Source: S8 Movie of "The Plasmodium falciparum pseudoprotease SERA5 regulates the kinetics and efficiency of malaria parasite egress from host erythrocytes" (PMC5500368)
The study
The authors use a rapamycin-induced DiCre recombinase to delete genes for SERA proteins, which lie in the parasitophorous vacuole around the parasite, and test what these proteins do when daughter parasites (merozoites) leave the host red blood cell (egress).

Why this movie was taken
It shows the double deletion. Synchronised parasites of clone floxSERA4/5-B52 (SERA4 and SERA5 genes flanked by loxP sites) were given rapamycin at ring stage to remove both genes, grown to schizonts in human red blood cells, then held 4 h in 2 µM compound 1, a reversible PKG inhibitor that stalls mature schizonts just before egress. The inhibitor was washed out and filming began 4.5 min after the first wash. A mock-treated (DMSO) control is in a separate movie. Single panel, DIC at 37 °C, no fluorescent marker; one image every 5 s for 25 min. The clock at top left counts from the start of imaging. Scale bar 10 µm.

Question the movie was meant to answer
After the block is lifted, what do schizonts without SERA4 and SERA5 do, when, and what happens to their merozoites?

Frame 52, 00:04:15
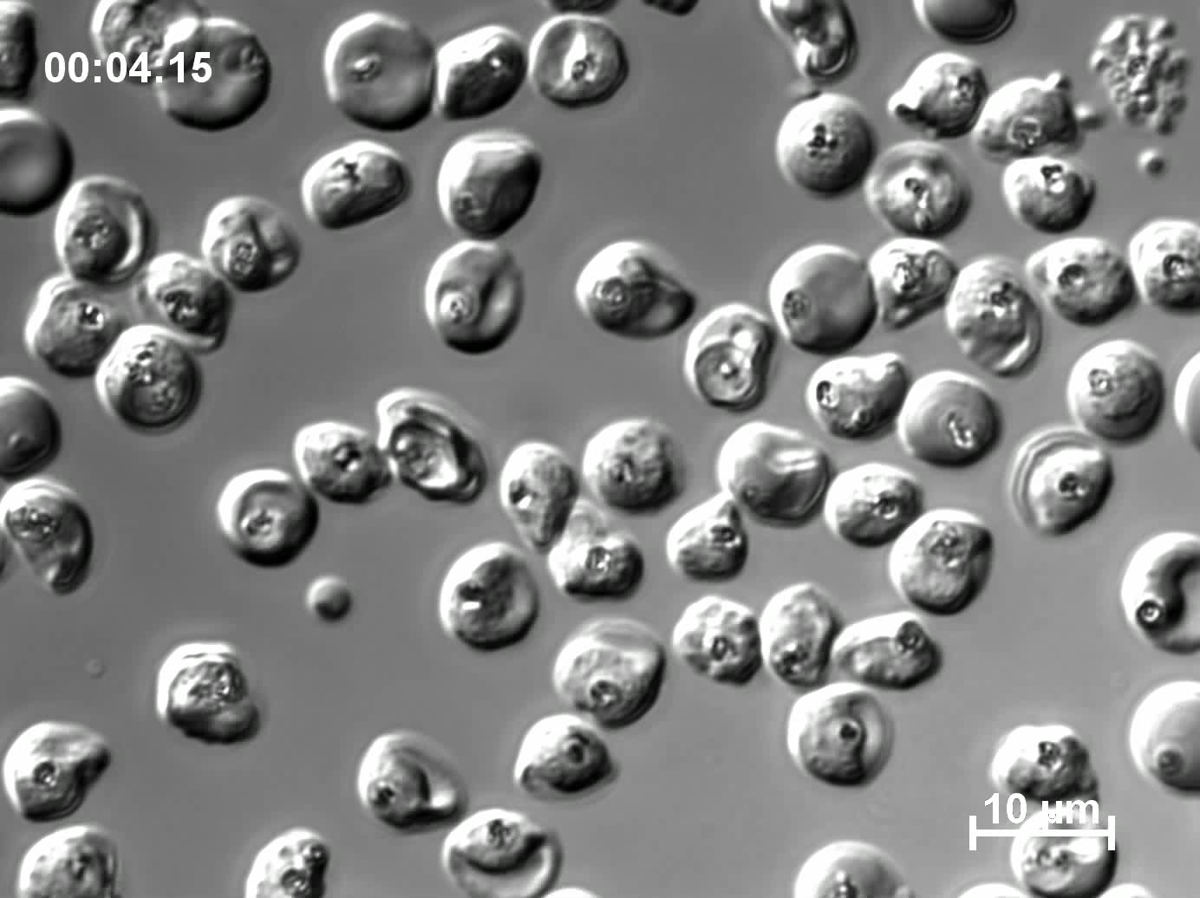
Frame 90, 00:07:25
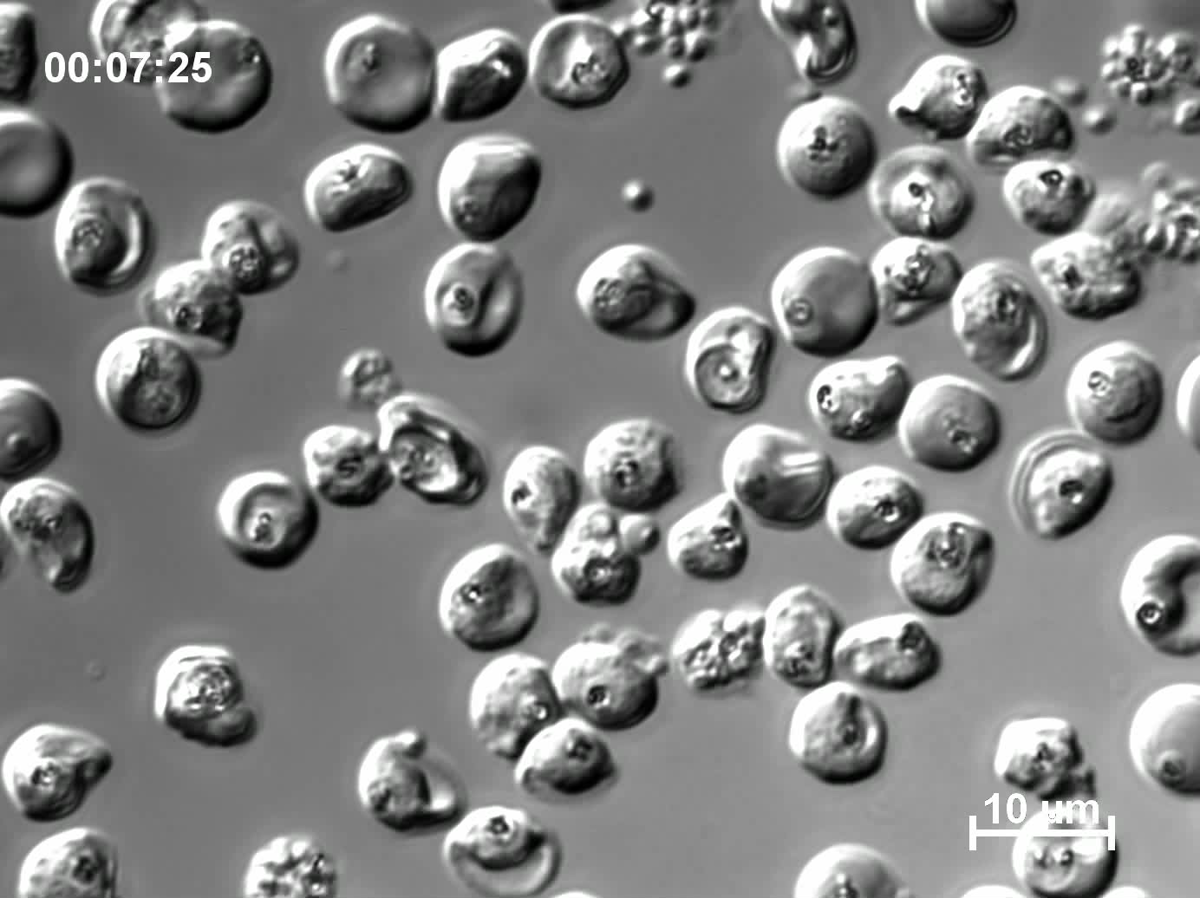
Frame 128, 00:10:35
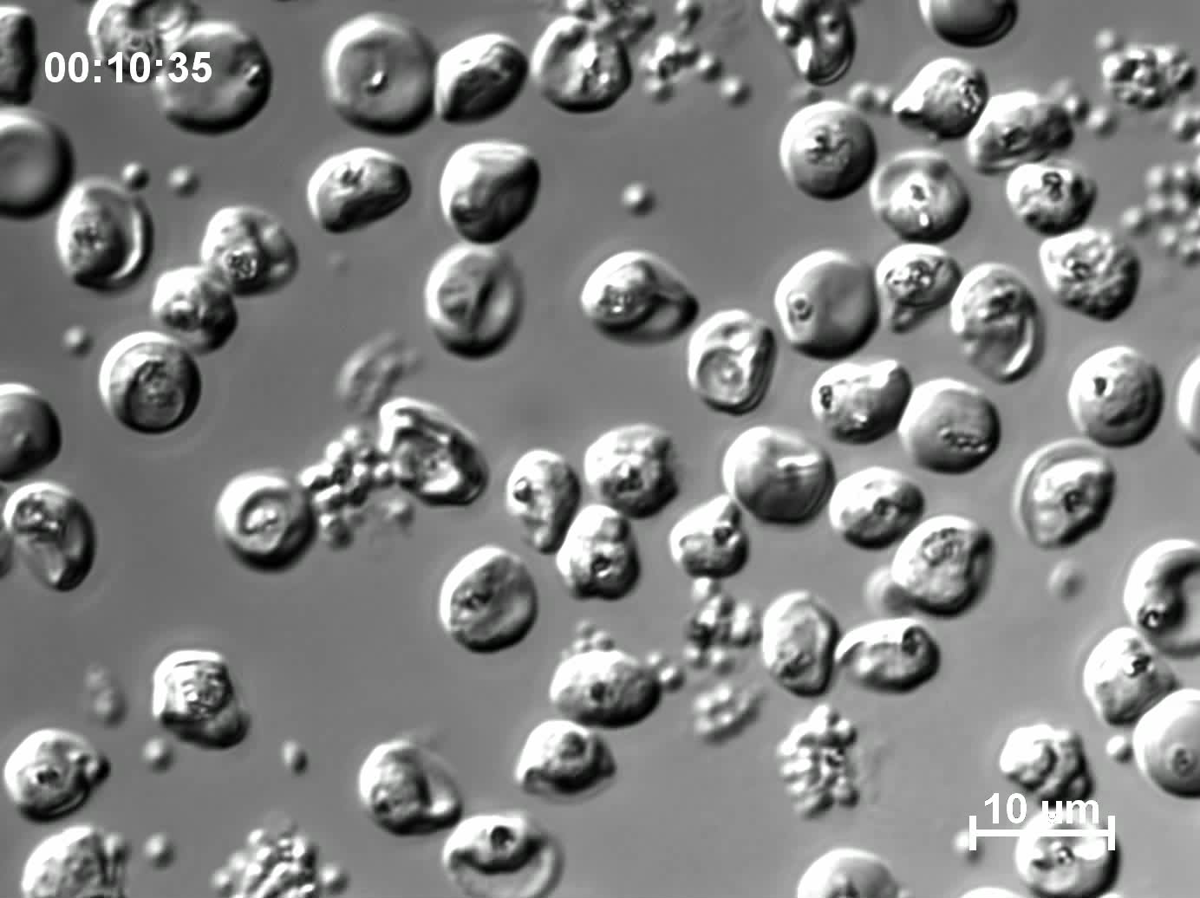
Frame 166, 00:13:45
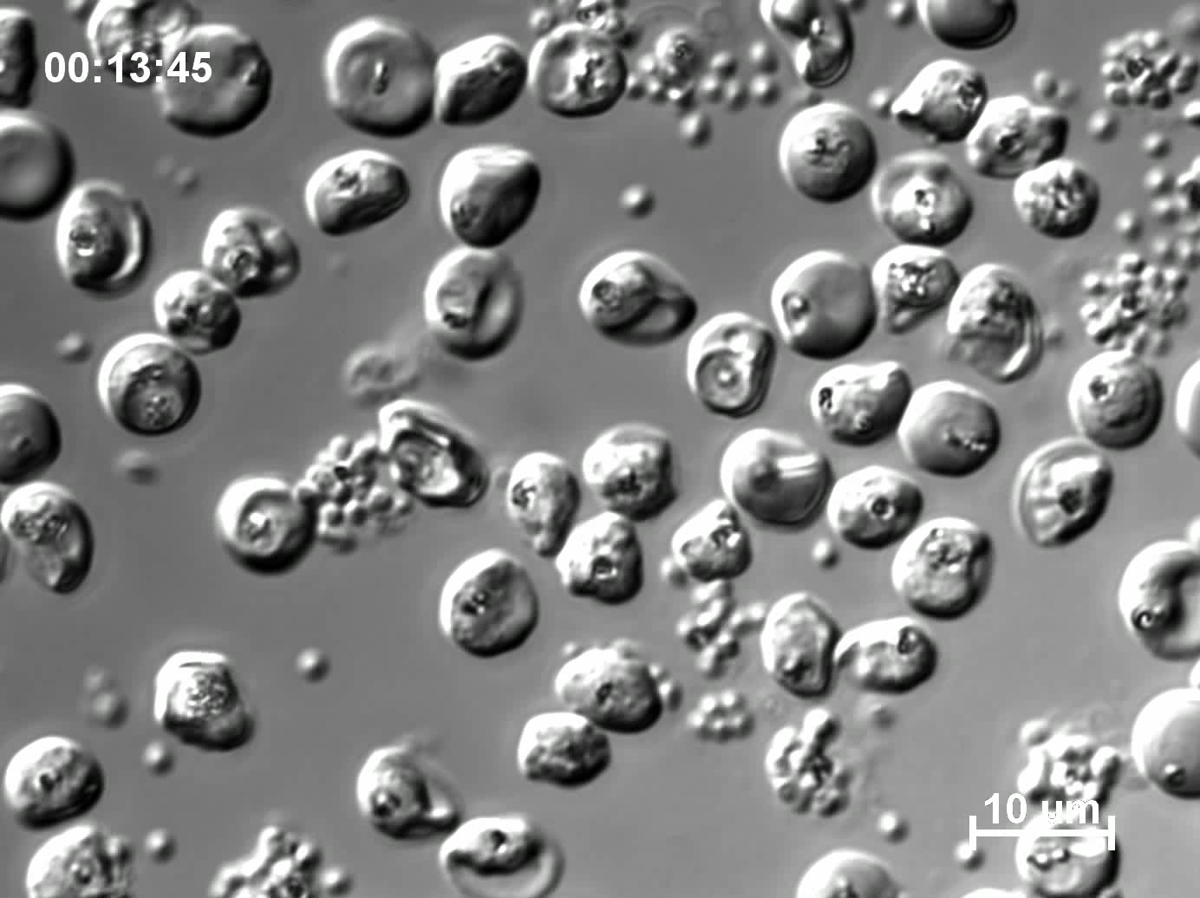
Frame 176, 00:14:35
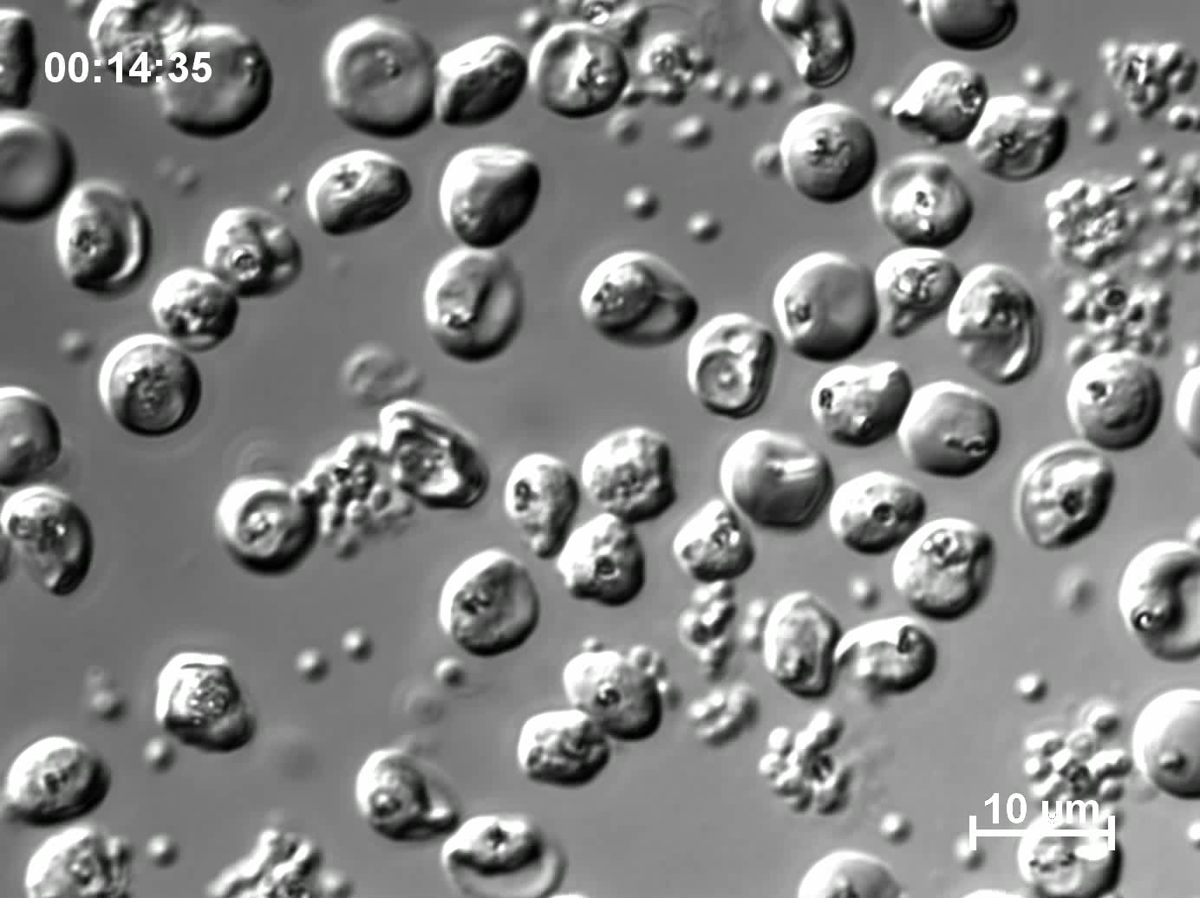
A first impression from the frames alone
Host membranes fail abruptly without SERA4 and SERA5, but merozoites stay as rosettes for minutes and loosen at very different rates. Seen: openings take about 5 seconds where resolved, yet most groups remain about 6 to 8 µm across for minutes. Some stay around their haemozoin to the end, while others spread into scatters. Established: normal egress usually scatters merozoites rapidly. Inference: opening and dispersal are separable, and the double deletion probably impairs the second step more than the first. The spread between cells might reflect how completely the vacuole membrane broke, residual SERA protein, or how old the schizont was.

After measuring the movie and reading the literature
Mutant malaria parasites burst but stay clumped
When malaria parasites lack the proteins SERA4 and SERA5, the host red cell opens but the daughter parasites of 8 of 10 cells scored were still in a compact clump two minutes later, a defect the source paper itself reports.

What could not be tested comes first. This movie has no membrane label, so it cannot show what holds the merozoites together, and I could not track every merozoite. The extent score below is by eye, not truly blind, and from one movie per condition.

Within those limits the observation is real. Malaria merozoites normally burst out and scatter. Two minutes after opening, 8 of 10 scored groups without SERA4 and SERA5 were compact and none had scattered; in the mock-treated control 1 of 10 was compact and 6 had scattered. Median extents were 8.0 and 12.5 µm (Mann-Whitney p = 0.013). Of eight mutant groups followed to the end, five kept a group around haemozoin, but only three of these had been open more than 15 min; one became a loose chain and two spread.

Two results narrow the first reader's wording. A five-second opening is not general: two of three openings examined closely took about 35-40 s from the first visible change, while the upper-right cell opened within one frame. And clustering is not confined to mutants, since one control rosette lasted to the end of its movie.

Clusters recur in both other mutant movies opened, including one made without inhibitor where many persist for 25 min. Both controls mainly scatter. This argues against the inhibitor, rapamycin or crowding as the cause.

The interpretation is partly supported. Opening and dispersal can be separated and dispersal is impaired. Opening is altered too, being premature in the paper's counts; I did not count every opening here, and the control has a small group loosening before its first scored event. The likeliest cause is the authors' own, early and incomplete membrane breakage. Labelled remnants support it in the single mutant; for the double mutant it is inference. One group that moved off its visible ghost yet stayed linked counts against membrane as the whole story, so adhesion remains a rival. Why cells differ is unknown: later opening did not go with wider spread (Spearman -0.52, p = 0.12, n = 10).

The paper reports the finding in its abstract, results and discussion and cites this movie for it; Fig 4, S2 Fig and Fig 8 illustrate it. S5 Fig and S1 Table hold only the genetic design and primers. Loss of the phospholipase LCAT gives a similar defect. Only a small per-cell score is added, so the finding is scored low.

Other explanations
1) Merozoites stick to each other, the residual body or the coverslip. For: 3 groups last over 15 min, clusters in S2 last 25 min, one group leaves its ghost yet stays linked, one control rosette persists. Against: WGA remnants on single-mutant clusters. No test here separates this from membrane retention. About 20% as main cause.
2) Crowding or chamber surface. For: S8 is crowded and surface effects were not measured. Against: S7 appears similarly crowded and scatters (6 of 10); the isolated frame-108 group stays compact; the sparse S2 field still has clusters. About 3%.
3) PKG inhibitor or rapamycin. Against: S2 clusters without inhibitor; rapamycin-treated parent in S3 scatters. About 2%.
4) Residual SERA protein as the cause of spread between cells. The paper gives about 2% non-excision for the single-deletion line; not measured for this line. Not testable here.

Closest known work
PMC5500368 (source, opened): same phenotype, movie and explanation. Nothing of substance is left as new; a per-cell extent score is the only addition.
PMC10325081 (LCAT 2023, passages opened): nearest other paper. Host membrane rupture appears normal, merozoites stay clumped, shaking rescues. Same separation of rupture from dispersal; a different gene, and egress delayed rather than early.
PMC4608996 (MSP1 2015): opened by word search, no match for dispersal, cluster, trapped or explosive.
PMC8479079 (MSA180): not opened; seen as a search result only.

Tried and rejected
Template matching of merozoites: missed many inside clusters and fired on cells and text; not used. Automated count of isolated merozoites: found 2-5 at the end where dozens are visible; failed its positive check. Change-score peaks: used only to propose openings; many were drifting cells. Opening time against spread: no support, sign opposite to that expected. My first wording that the control's first opening was frame 145 was too wide; corrected after a check.

